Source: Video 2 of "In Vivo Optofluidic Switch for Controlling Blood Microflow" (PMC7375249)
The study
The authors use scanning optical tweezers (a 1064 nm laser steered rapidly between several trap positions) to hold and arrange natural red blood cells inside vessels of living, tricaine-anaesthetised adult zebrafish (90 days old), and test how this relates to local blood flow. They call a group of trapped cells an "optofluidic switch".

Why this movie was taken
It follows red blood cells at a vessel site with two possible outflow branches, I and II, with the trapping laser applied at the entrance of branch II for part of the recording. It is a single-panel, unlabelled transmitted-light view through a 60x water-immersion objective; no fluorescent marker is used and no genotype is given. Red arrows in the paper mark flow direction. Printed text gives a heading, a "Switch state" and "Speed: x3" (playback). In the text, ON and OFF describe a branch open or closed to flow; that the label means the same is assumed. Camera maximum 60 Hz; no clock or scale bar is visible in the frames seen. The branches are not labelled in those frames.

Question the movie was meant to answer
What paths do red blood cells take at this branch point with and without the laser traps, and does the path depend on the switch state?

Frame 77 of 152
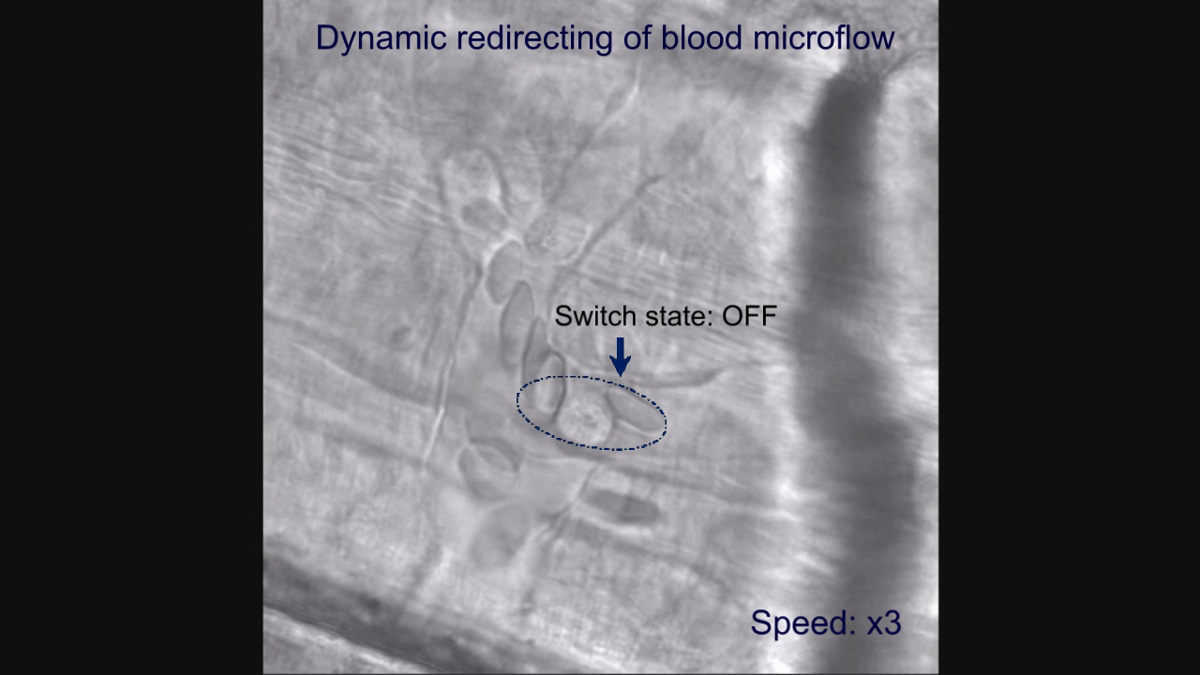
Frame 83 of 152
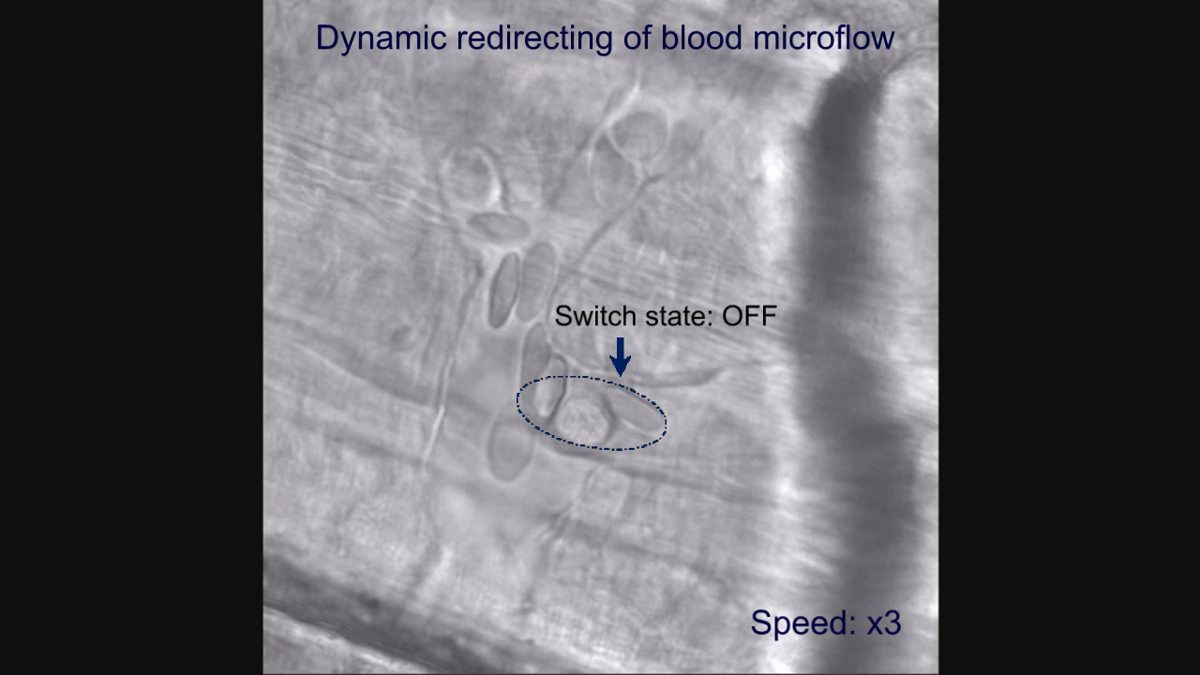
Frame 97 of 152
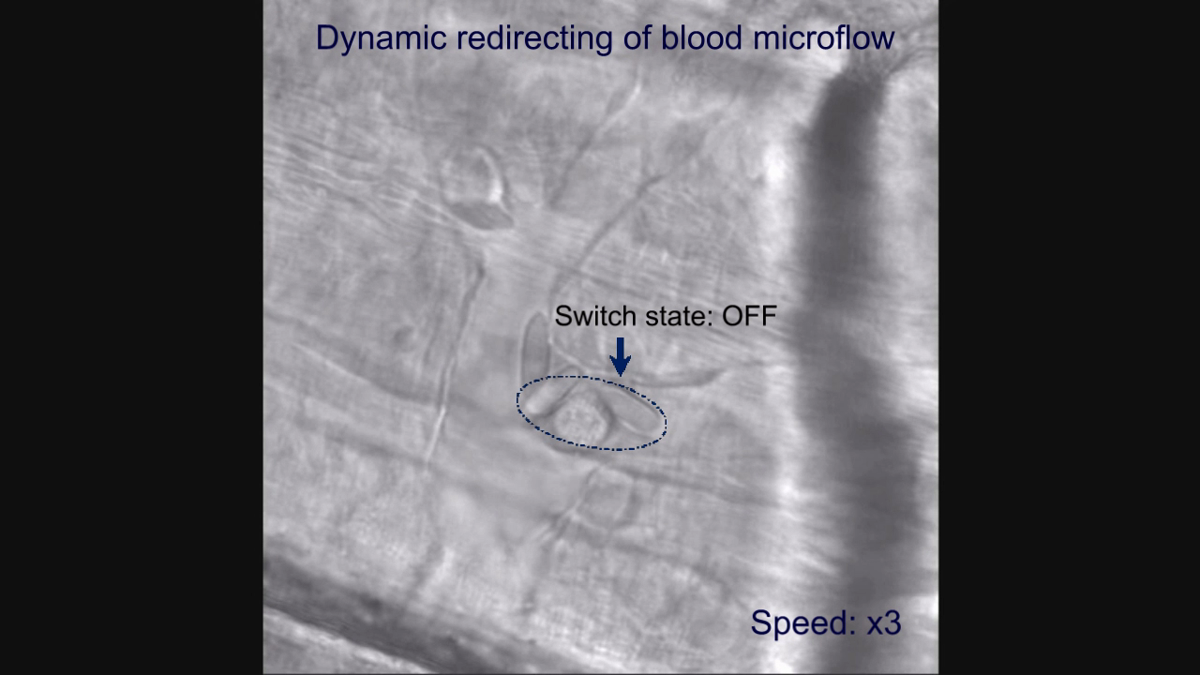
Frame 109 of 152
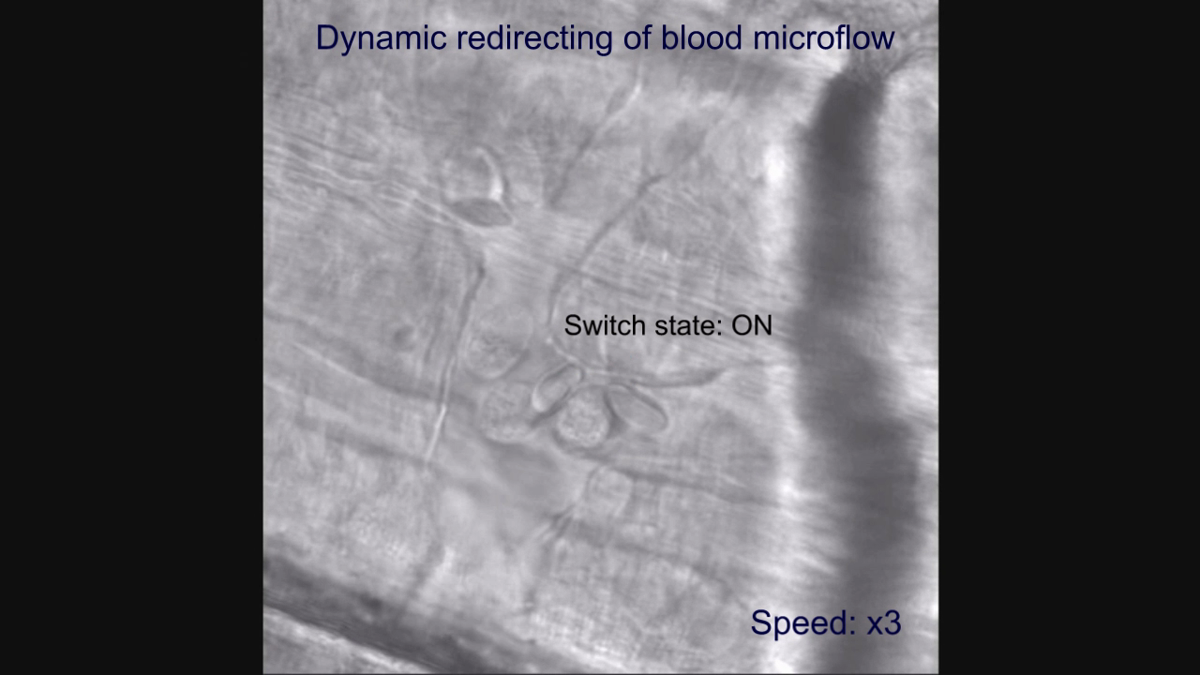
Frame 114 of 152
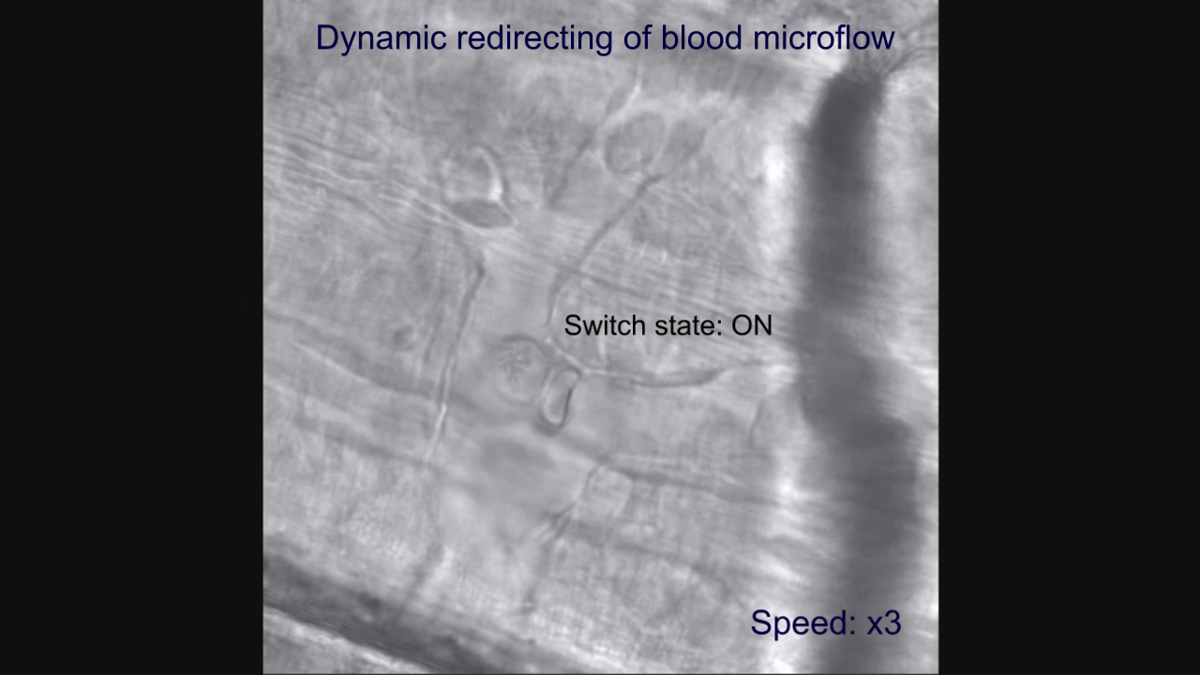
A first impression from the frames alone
Diverted cells may leave a lasting obstruction that outlives the switch. Seen: after the round cell moves, a compact rounded body occupies one downstream outlet. A red cell then turns crosswise at its mouth (by about frame 83) and stays there to frame 152, through the return to ON. Other cells leave by the neighbouring outlet. Inference: transient diversion may have lodged cells downstream and changed the network, so the return to ON would not restore the original state. An arch-like outline is already visible at this outlet in frame 1. A blind end, a tight loop or an outlet leaving the focal plane could therefore have collected the cells instead.

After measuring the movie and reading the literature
Two blood cells stay parked in side pocket
In one recording from a zebrafish vessel, while laser-held cells diverted blood into a nearly still branch, two blood cells came to rest in and across a small arched side pocket and were still there about nine seconds after the laser was switched off, but whether they blocked a working vessel could not be tested.

The tests that would show a lasting obstruction could not be run here: no z-stack, no plasma tracer, no laser-free control, and only 44 frames (about 9 seconds) after release. What follows is one event in one movie.

The vessel feeds two routes. Red cells normally turn right into branch II, while branch I is nearly still. Branch I forks again: its right arm runs to the upper right, and its left arm is an arch-shaped pocket. When traps hold cells at the entrance of branch II, cells move up branch I and meet this second fork.

The observation is real. The arch is outlined from frame 1 and contains no cell until the diversion. One cell arrives at frames 70-71, pauses for about a second, and slips into the arch at frames 77-79; similarity to the arch's earlier appearance falls from 0.98 to 0.71 at frame 78 and stays at about 0.8 or below. A second cell reaches the mouth at frames 78-79, lies crosswise by frames 82-84 and settles by about frame 90. Both remain in the last frame. Drift was corrected, and the crosswise cell still wanders by a few pixels, so this is no frozen patch. In all, 2 of about 10-11 cells reaching the fork went left and 8-9 went right by eye; an automatic gate confirmed most but missed two.

The interpretation is half supported. The arrangement of cells outlives the switch. Whether an outlet was blocked is untested. No cell was ever seen to pass through the arch, and branch I shows only two further cells after release and none from about frame 129, so little pushes on the parked pair. A pocket or an out-of-plane outlet explains this without lasting harm (about 0.75). Two results go against that reading: the cells entered in series, the second being drawn in by about 20 pixels, and once the mouth was occupied 6 of 6 later cells went right, against 2-3 of 4-5 before. The numbers are too small to decide, and I keep obstruction at 0.2. Also, the arch cell may be a resident cell that sat at the branch mouth until frame 66, rather than newly diverted blood; this is inferred.

It did not repeat. In Video 1, the only usable comparison, a cell stalled during closure is gone soon after release.

The text reports only that flow returned to branch II. Fig. 3c, however, draws a track ending at zero velocity on the crosswise cell, visible in the background; Fig. S6 shows only whole-branch arrows. Tweezer-made clots, capillary plugs and bead obstruction are known. What is left as new is a small, single description.

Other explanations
1) Lasting obstruction of a patent outlet, about 0.2. For: serial entry; second cell drawn into the mouth; once it was there 6 of 6 later cells went right, against 2-3 of 4-5 before. That shift is in the direction of obstruction but too small to decide (Fisher exact, hand-calculated from the counts, p about 0.13-0.18). Against: no cell was ever seen to pass through this outlet, and only about 9 s was filmed after release, with little driving flow. 2) Adhesion or a laser-damaged cell, under 0.05, not directly tested: the crosswise cell still shifts over 8 px and the marked trap site is over 20 um away. 3) Lingering at a bifurcation apex, under 0.05: the first cell's 1 s pause looks like it, but lingering ends with entry to a daughter branch and these cells stayed. 4) Frozen or spliced patch, focus shift or drift: excluded, because the cells are followed in frame by frame and keep moving slightly after registration.

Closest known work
Nearest: PMC7375249 (opened, source), which plots the track ending on this cell in Fig. 3c but does not discuss it. Left as new: only the description that two untrapped cells parked at the second fork and outlasted the switch. PMC7140472 (opened; review describing Zhong 2013, which I did not open): trapped cells form clots that block a mouse capillary and are then removed with the tweezers; there the trapped cells are the plug, here untrapped cells park downstream. PMC9204343 (opened): microsphere plugs and recanalisation in mouse brain; different plug, organ and time scale. PMC3419171 (opened): bead obstruction in zebrafish brain vessels leads to pruning; proven blockage, longer times. PMC13351919 (opened): red cells linger at bifurcation apexes; transient. PMC4802177 (opened) and PMC13395187 (opened): tweezers in zebrafish; passages read mention no downstream lodging.

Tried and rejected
Looked for any cell passing through the arch: none, so patency is untestable. Split the outlet choices before and after the mouth was occupied: 2 of 4-5 left, then 0 of 6; leans towards obstruction, not decisive. An earlier wording that an overall 8:2 split predicts the later choices was dropped, because that split includes those later cells. Parked cell's position over time: slow wander, not diagnostic of a pulse. Drift, focus and splice artefacts: excluded. The gate missed two visible passages, so it is not used alone. Unregistered Video 1 difference was dominated by drift and discarded; the Video 3 comparison was dominated by focus change and not used. Searches 23-26 and 29-31 returned no report of downstream lodging after optical diversion.

